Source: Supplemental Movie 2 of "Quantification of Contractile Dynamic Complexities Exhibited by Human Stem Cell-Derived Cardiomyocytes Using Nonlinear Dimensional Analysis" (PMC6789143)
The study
The authors film cardiomyocytes derived from wild-type human induced pluripotent stem cells (hiPSC-CMs), turn their contractions into motion waveforms by video motion tracking, and analyse those waveforms with linear measures (beat rate, velocity) and nonlinear ones.

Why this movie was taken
It shows the motion-tracking step for one of two independent samples, called Cluster B. The cells were purified in lactate medium; no drug or electrical pacing is mentioned for this sample. Single bright-field view, no fluorescent marker. The software compares blocks of pixels between frames and calculates motion vectors; the red marks overlaid on the grey image are presumably these vectors (the colour is not explained). Source videos were recorded at 100 frames per second for 20 s, at 37 °C and 5% CO2. The playback speed of this file and the time span it covers are not stated; many frames are repeats. No clock or scale bar is visible in the frames supplied.

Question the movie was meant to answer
Where in the field is motion detected, in which directions, and how does it change over time?

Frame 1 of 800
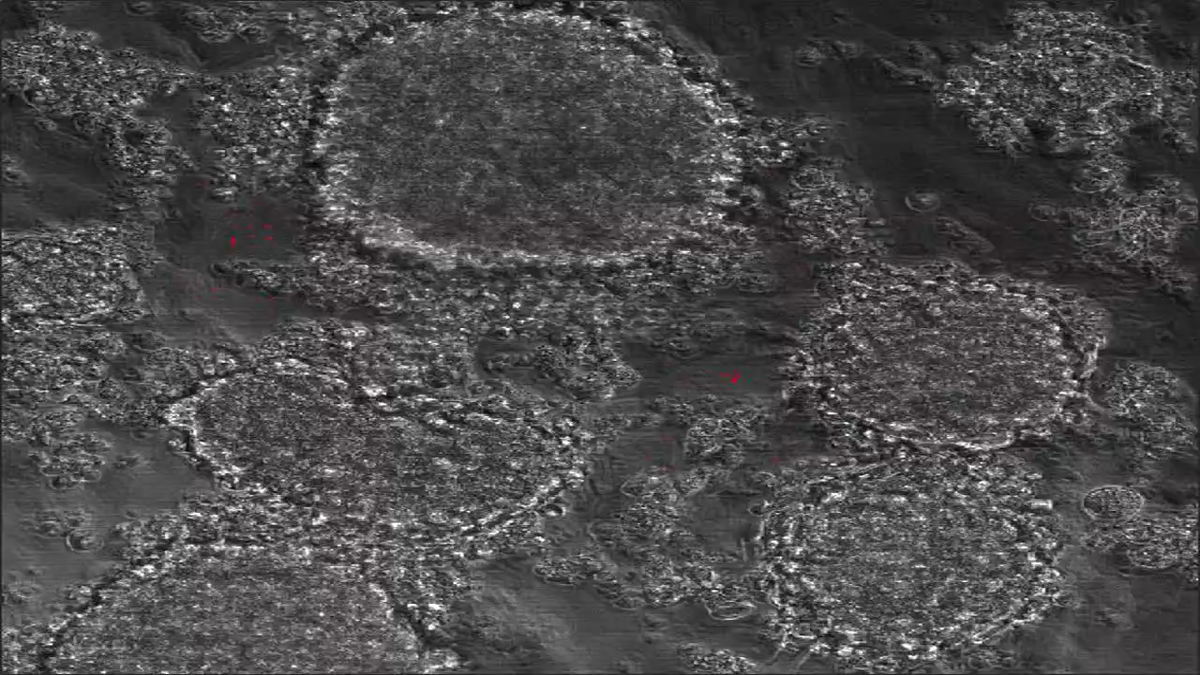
These human cardiomyocytes, derived from induced pluripotent stem cells, have gathered into about five dense, rounded clusters, joined in places by looser granular material, probably smaller cell groups mixed with debris from lactate selection. Cardiomyocytes can burn lactate when glucose is scarce, whereas most other cell types cannot and die. Such immature cardiomyocytes typically beat without pacing: the membrane depolarises spontaneously, calcium enters and triggers release from the sarcoplasmic reticulum, and calcium on troponin lets myosin pull on actin. Calcium is then pumped back or extruded and the cell relaxes. Gap junctions can carry the action potential between touching cells, so a cluster may contract as a unit and tug on its neighbours. Without a calcium or voltage marker, the experiment reads only the mechanical end of this chain, as displacement.

The clusters appear to be mechanically quiet now, probably between beats, because their interiors and rims carry almost no motion vectors. The few vectors lie mostly in the smooth gaps, beside the largest cluster and between the central and right-hand clusters. They could report thin material being pulled, but block matching is unreliable where texture is poor, so tracking noise is as likely. One frame cannot establish a rhythm, or whether the clusters are coupled.

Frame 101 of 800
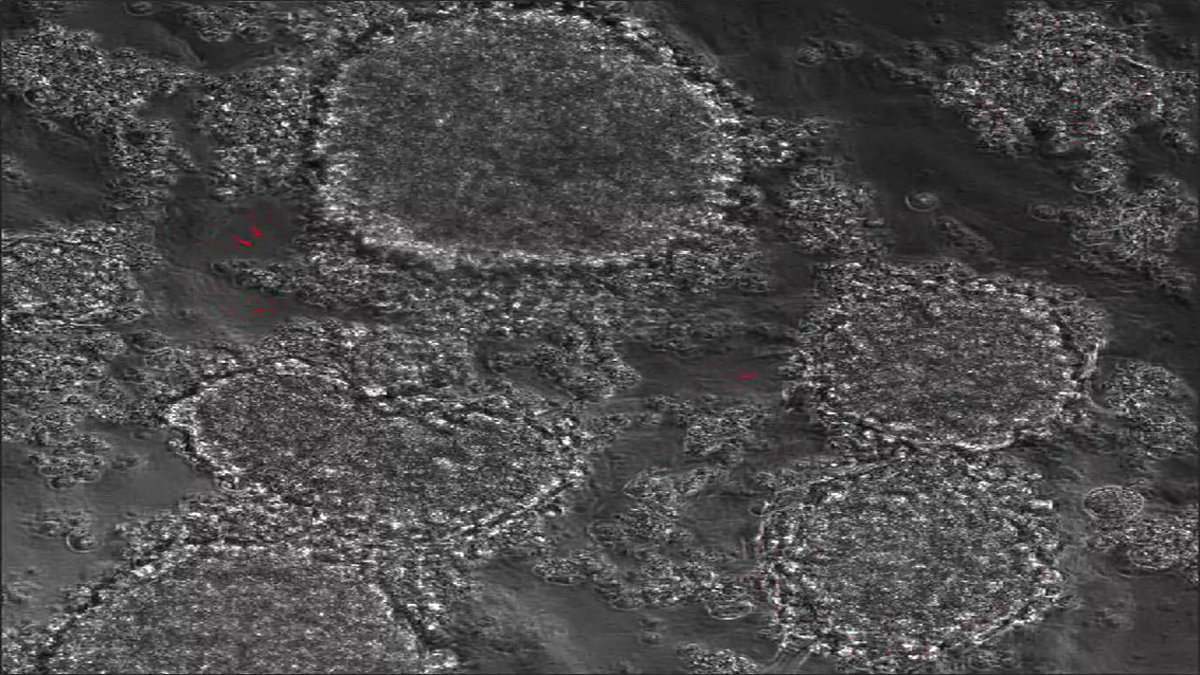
The right side of the culture has probably begun a beat. For the first time, motion vectors lie on textured cell material: scattered through the loose upper-right cell group, and along the left rim and lower part of the lower-right cluster. Block matching is more trustworthy there, so these small vectors more likely report sarcomeres pulling on the surrounding tissue, although one frame cannot separate early shortening from relaxation.

Before this, the clusters showed no clear displacement, consistent with a diastolic pause, and the large upper and left-hand clusters still seem quiet. The two moving groups are separated by a cluster with few or no vectors. Their near-simultaneous motion could reflect conduction through thin cell bridges, passive pulling, or independent pacemaking that happens to coincide.

The vectors in the smooth gaps kept changing position and direction while neighbouring cells stayed still, which strengthens the case that they are tracking noise.

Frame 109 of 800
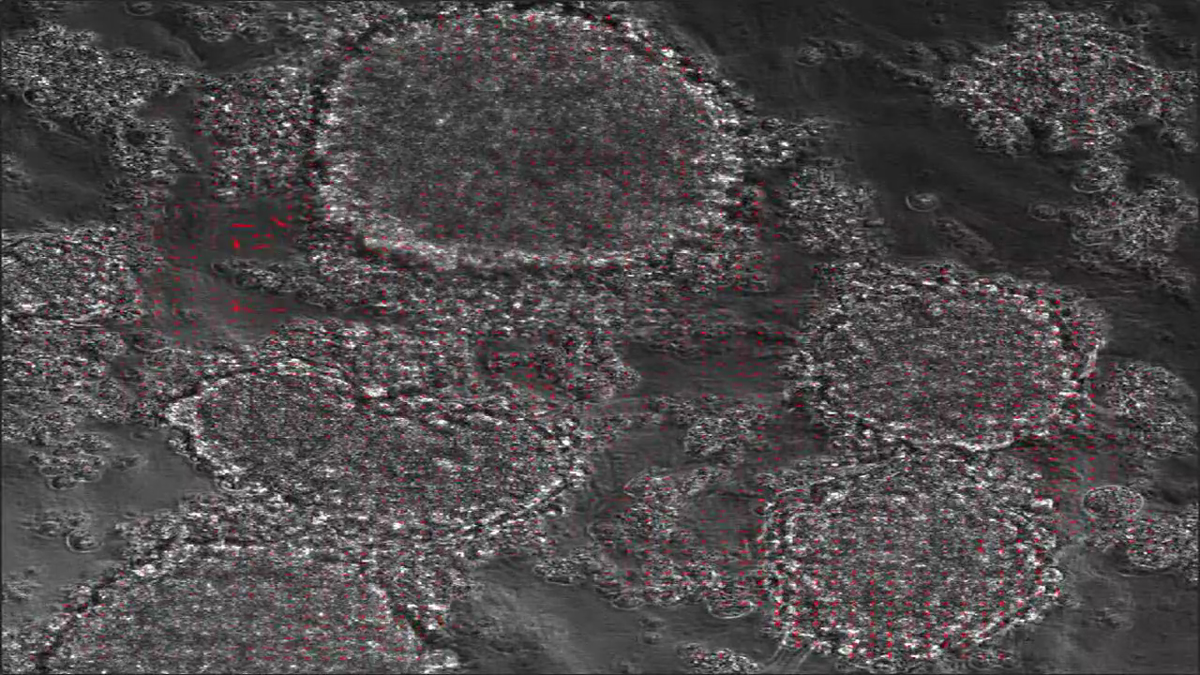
The beat now involves most of the culture, and the cells are shortening: starting from rest, tissue draws inward and every cluster has begun to lose projected area. The loose upper-right group starts first, the lower-right cluster follows within a few file frames, mainly at its lower-left, and then come the upper cluster of the right-hand pair, the rim of the largest cluster and the bottom-left cluster. By now the upper-right and lower-right tissue has shrunk by roughly 1.5%, but the left-hand cluster by only about 0.2% as it shifts slightly toward the right, as if tugged before its own shortening builds.

Shrinkage in each mass suggests that most contain cells contracting on their own account, since passive pulling alone should stretch or shift them. The upper-right lead favours activation near there, but mechanical order need not follow electrical order: in other hiPSC-cardiomyocyte sheets, contraction began at several sites although excitation spread from one region (PMC7511828).

Other smooth areas stay empty, which argues against a whole-field shift. Orderly vectors in gaps between moving clusters probably report thin material being pulled.

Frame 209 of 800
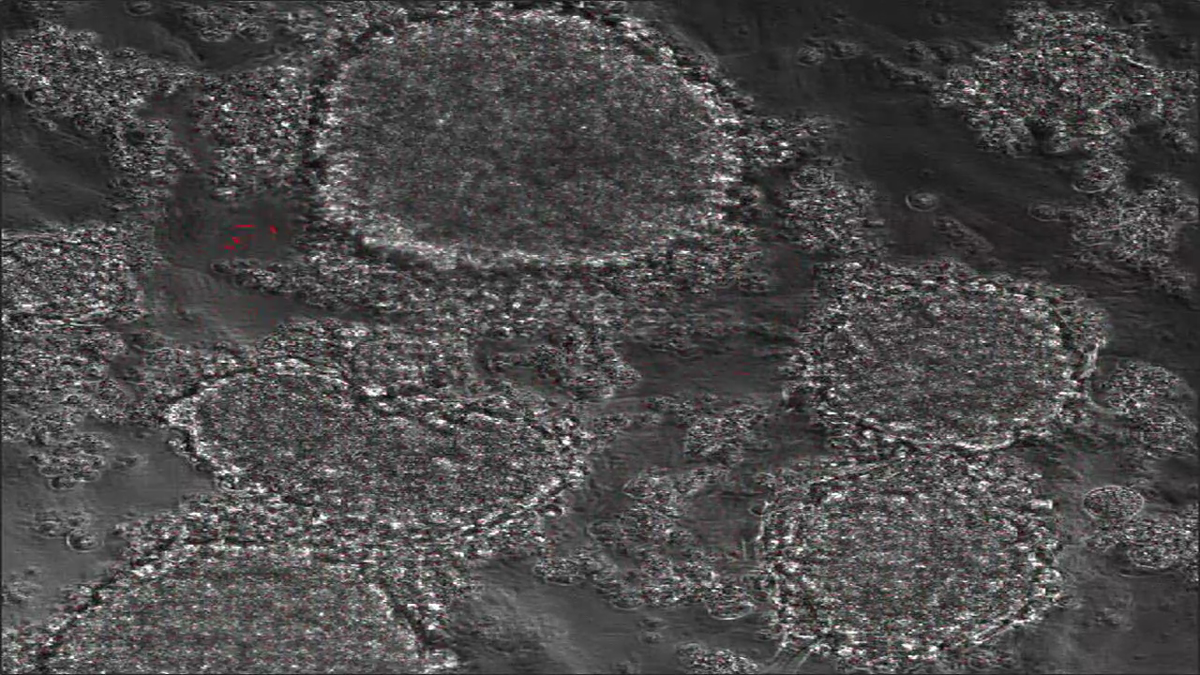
The culture has completed one whole beat and is back near rest. During the first bout the clusters kept drawing inward until their projected area had fallen by about 3% in the lower-right cluster, 2% in its upper neighbour and the upper-right group, 1.5% in the largest and bottom-left clusters and 1% in the left-hand one. They then held short for a while, probably with calcium still on troponin, and the second bout retraced the first almost exactly in reverse. The pair of bouts is therefore one shortening and one relaxation, with calcium presumably pumped back or extruded, rather than two beats.

Recoil is not sluggish: on the right it is at least as fast as shortening. The upper-right group re-expands first, while the largest and left-hand clusters, which shortened more slowly, re-expand later. The right-hand pair briefly swells past its resting size and shifts past its resting place. The bottom-left cluster is first carried further toward the right and only then swings back with a slow tail. Unequal relaxation in a linked network, with elastic and viscous drag, could cause both.

The smooth patch left of the largest cluster still carries changing vectors while its neighbours rest, so much of that signal is tracking noise.

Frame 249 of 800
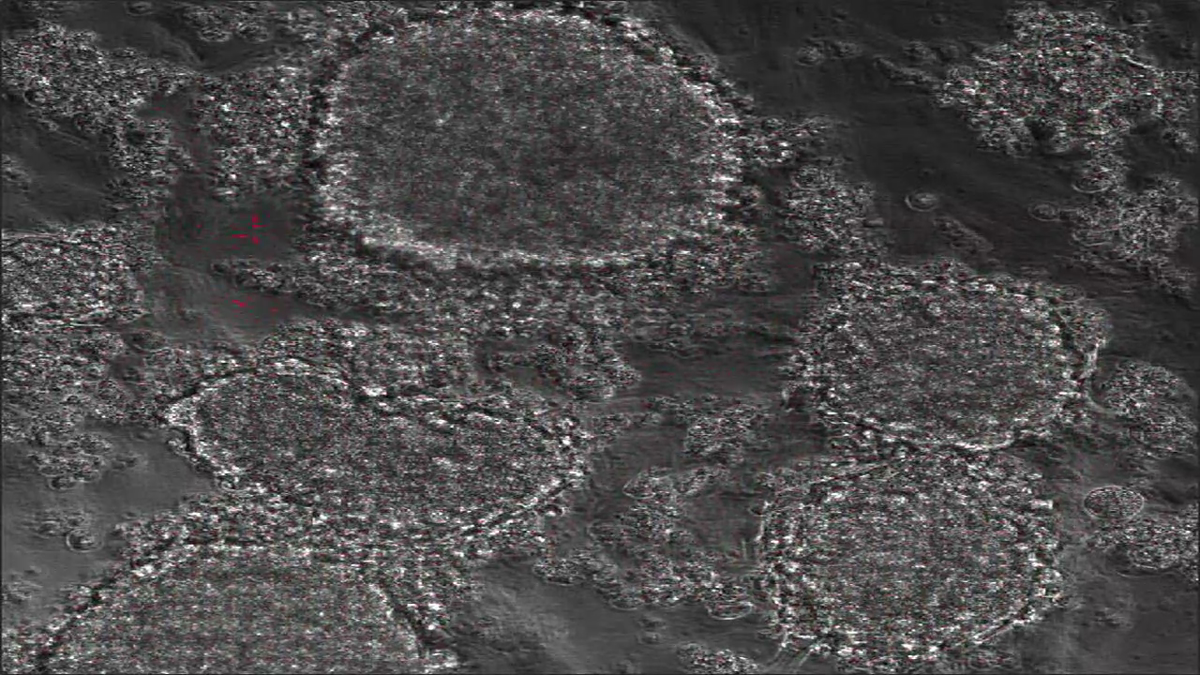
The culture stays in its mechanical pause, most likely diastole: no cluster shows coordinated displacement, and their outlines hold steady. Cytosolic calcium is probably low, leaving the thin filaments switched off and few myosin heads pulling. The membrane may meanwhile be drifting toward threshold through pacemaker currents or spontaneous calcium release, but neither would move the cells enough to be tracked.

This rest differs from the lull between the two earlier bouts. During that lull the cell masses stood still while shortened; now the tissue has returned to its pre-beat arrangement, so this is rest between beats rather than a hold within one. The shared silence also means no cluster is beating visibly on its own rhythm, which fits a linked network but does not show how it is linked.

The few vectors flicker in the smooth patch left of the largest cluster and in the gap just below it, changing direction while the neighbouring cells stay still, so they remain best read as tracking noise.

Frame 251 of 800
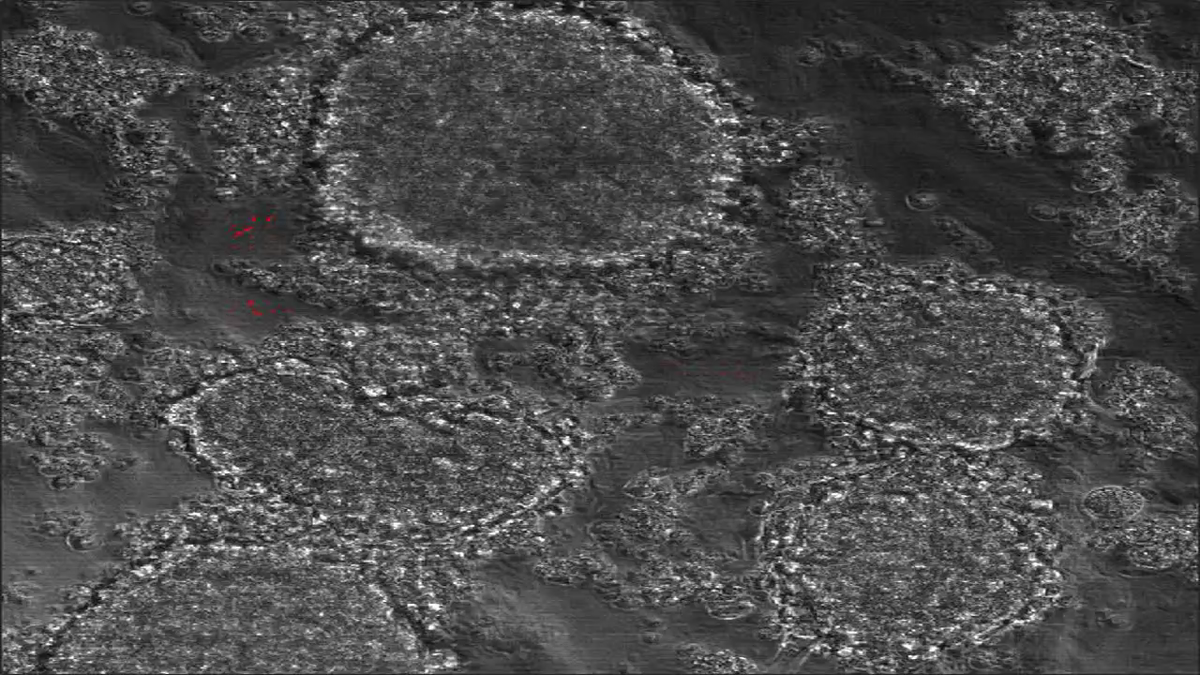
The cardiomyocytes remain at rest, most likely still in diastole: no cluster rim or interior shifts, and none carries clear motion vectors. The faint, regular speckle over the clusters has faded, but the tissue beneath it has not moved, so this is better read as near-zero vectors or compression residue than as a contraction ending.

The smooth patch left of the largest cluster and the gap below it still carry vectors that have changed direction while the neighbouring cells stay still, again fitting tracking noise. A few very faint marks also lie in the thin area between the central and right-hand clusters. That area moved with the clusters during the beat, so a slight early pull is possible, but with both neighbours still, noise is likelier. The interval is too short to show whether any cells are nearing their next action potential, which this mechanical readout would not detect before they shorten.

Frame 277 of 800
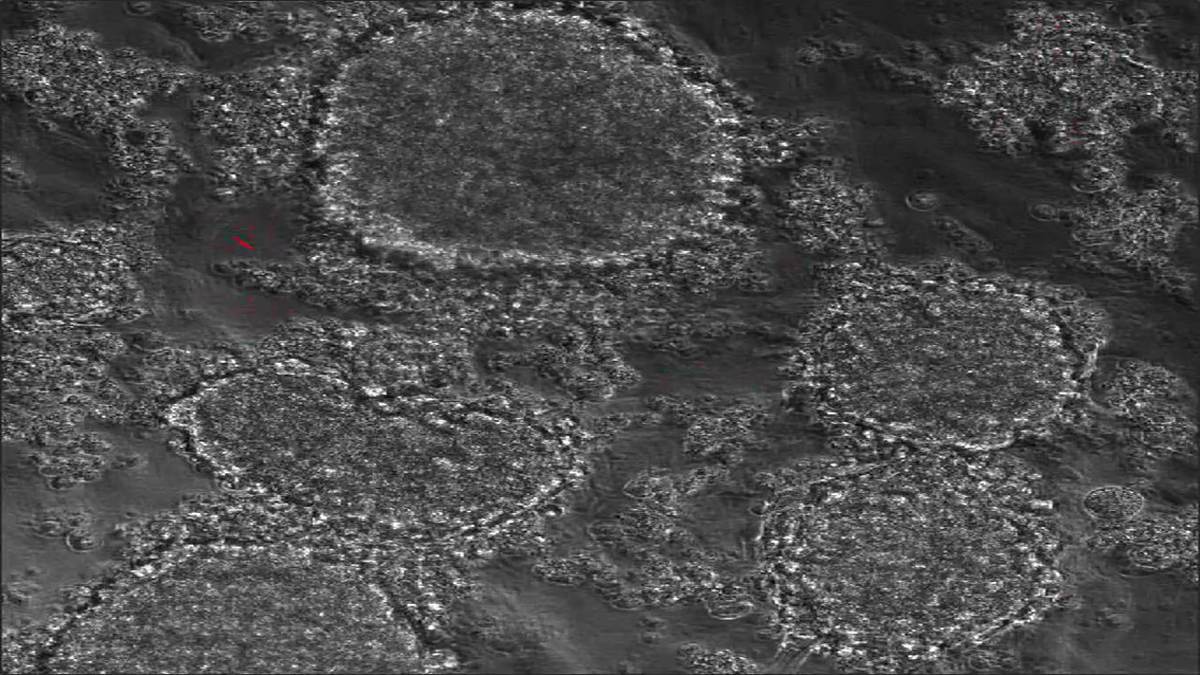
The culture spent most of this interval at rest, but the loose upper-right cell group may now be starting the next beat. Small, faint motion vectors appear on its textured material only at the end, while the large clusters and their rims stay still. The same group moved first in the earlier beat, so sarcomeres there are probably beginning to shorten after a spontaneous action potential released calcium. Its cells have not yet shifted measurably, so a tracking fluctuation remains possible.

If this onset is real, the upper-right group again precedes the lower-right cluster. Early motion need not mark the pacemaker, however: loosely attached cells may simply move more easily, and the delay between excitation and shortening can differ between regions.

The faint marks between the central and right-hand clusters vanished without any spread, favouring noise over an early pull. The smooth patch beside the largest cluster keeps flickering independently of its neighbours, as before.

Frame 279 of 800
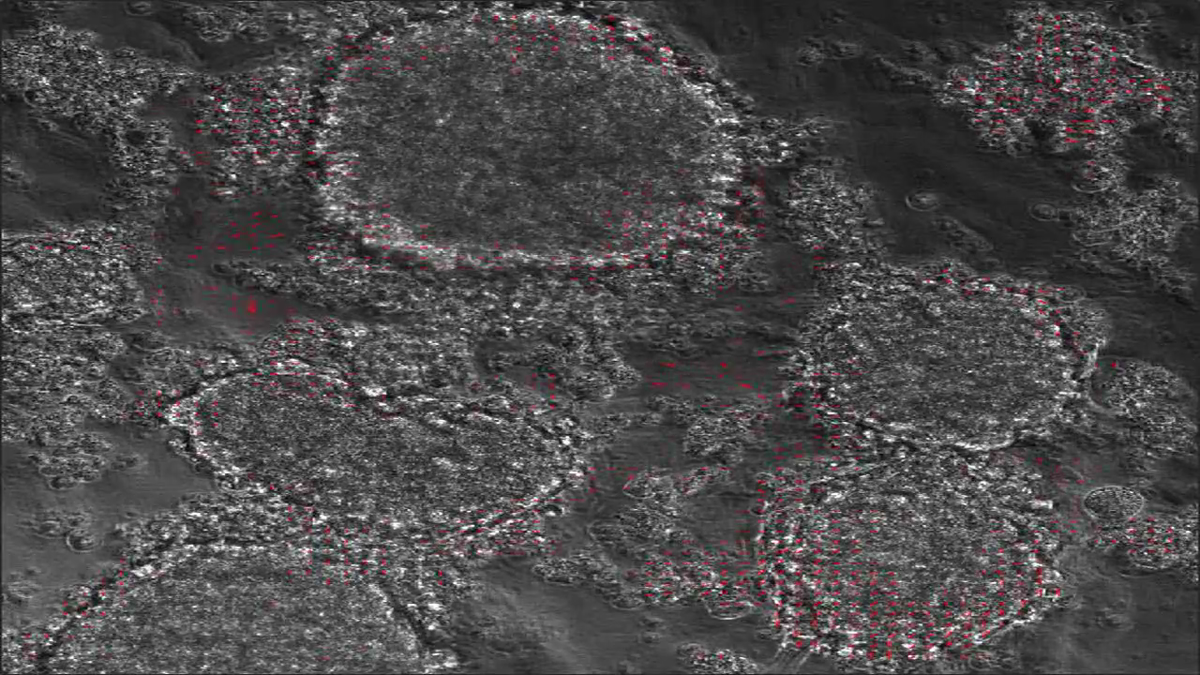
A new beat has started, which confirms that the weak motion in the loose upper-right group was a real onset. That group now moves throughout, joined by the lower half and sides of the lower-right cluster, the rims of the largest and left-hand clusters, and small groups beside them. Action potentials have probably released calcium in many cells almost together, and sarcomeres are shortening.

The upper-right and lower-right groups are again prominent early, so the beat probably repeats a similar activation pattern. The upper-right group's lead favours a pacemaker near there, though looser attachment remains possible.

The largest cluster moves mainly at its rim. A mass shortening toward its middle displaces its edge most, so its quiet centre need not be inactive, although poor texture there could also hide motion. The lower-right cluster is stiller near its junction with the cluster above, perhaps because they restrain each other. Near-simultaneous recruitment of separated groups fits electrical coupling, but tugging remains possible.

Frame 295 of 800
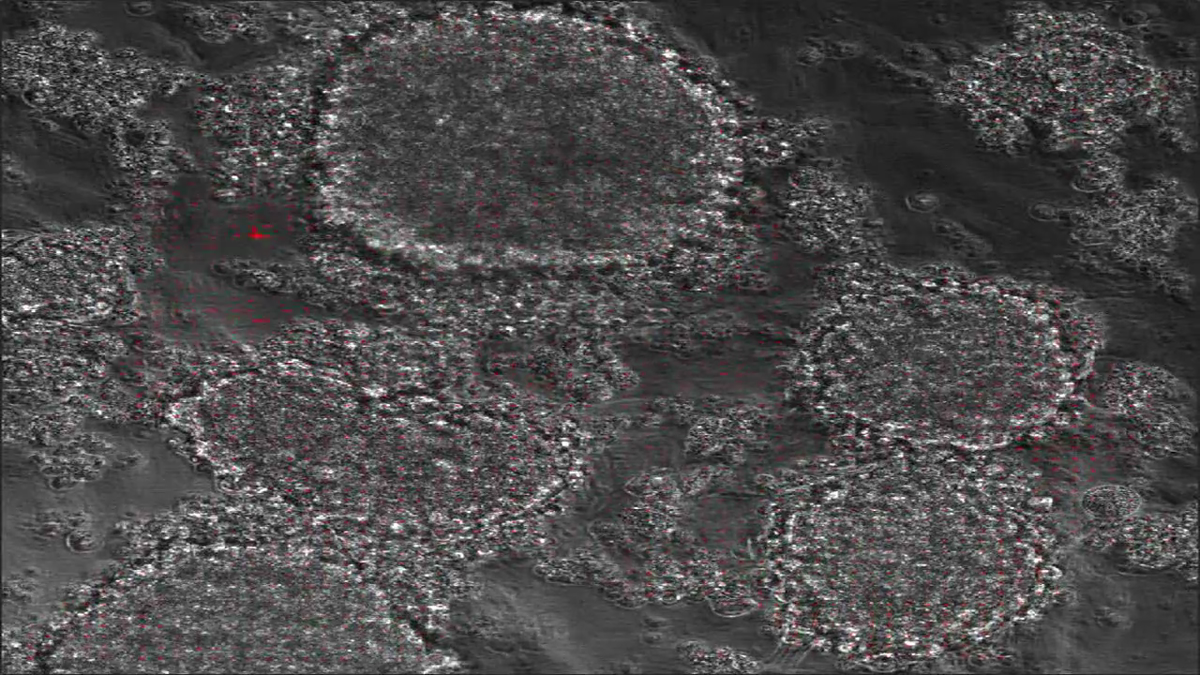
The right-hand side of the culture is close to peak contraction while the left is still shortening. The upper-right group and lower-right cluster have reached roughly nine-tenths or more of the area loss seen in the previous beat, and the upper cluster of the right-hand pair is close behind. The largest, bottom-left and left-hand clusters have completed only about 60 to 70% of theirs. The fading vectors therefore mark slowing on the right, not release: the tissue remains drawn in, probably with calcium still on troponin and myosin holding tension.

The upper-right group moved first and slows early, followed by the lower-right cluster. The left-hand cluster first drifted toward the right and is now reversing as its own shortening builds, which suggests that it was tugged before it pulled. Motion has also spread from the rim of the upper right-hand cluster into its outer half. Activation passing between groups would give such an order, but local differences in contraction speed, stiffness or attachment could too.

The smooth patch beside the largest cluster keeps erratic vectors, so tracking there stays unreliable.

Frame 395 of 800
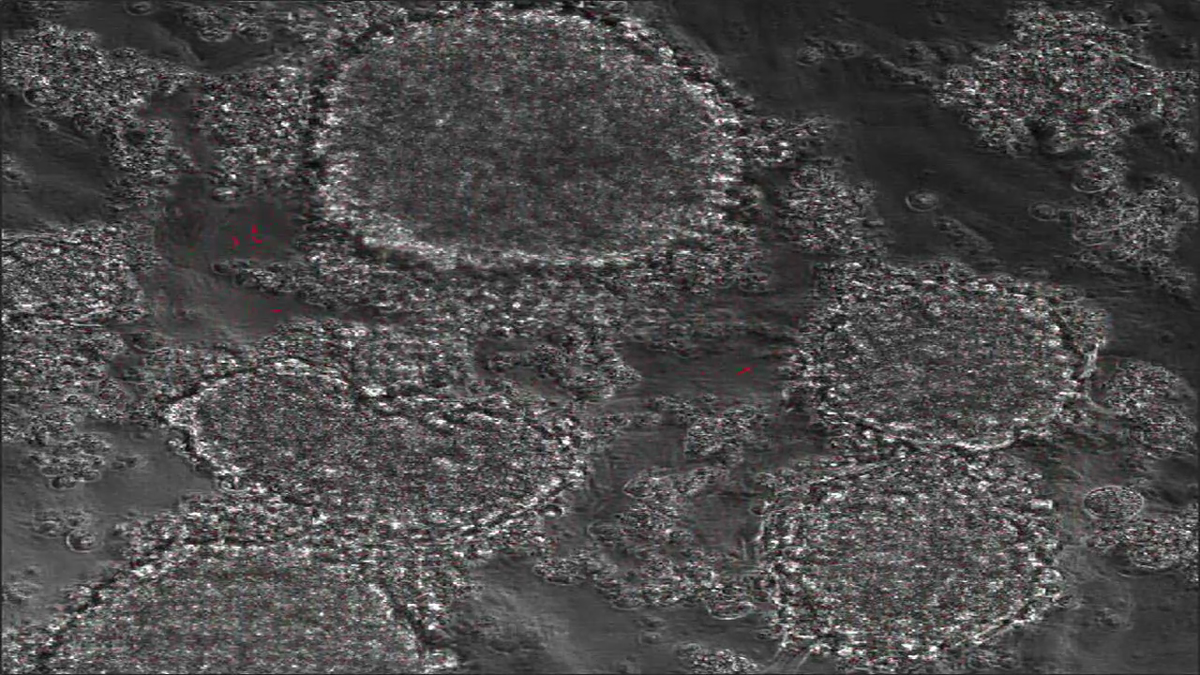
The culture has completed the beat and is back at rest. After a hold in the shortened state, the second bout carried the clusters back along nearly the same paths, as expected if calcium leaves the cytosol, myosin detaches and compressed and stretched material recoils. The upper-right group re-expanded first, then the right-hand pair and the largest cluster, then the bottom-left and left-hand ones.

Recoil was brisk. The right-hand pair re-expanded quickly, overshot its resting size by about half a percent and settled. Its junction did not hold still: the border region moved about as far as the cluster interiors, the two masses partly shearing along it, so simple mutual restraint does not fit.

The bottom-left cluster behaved differently. While the others relaxed, it moved further toward the right as a body, then re-expanded and swung back late with a slow tail, as in the previous beat. Its strong motion in this bout therefore begins as displacement, probably by neighbours or tissue beyond the view that relaxed at other times.

The lone vector between still clusters is probably noise.

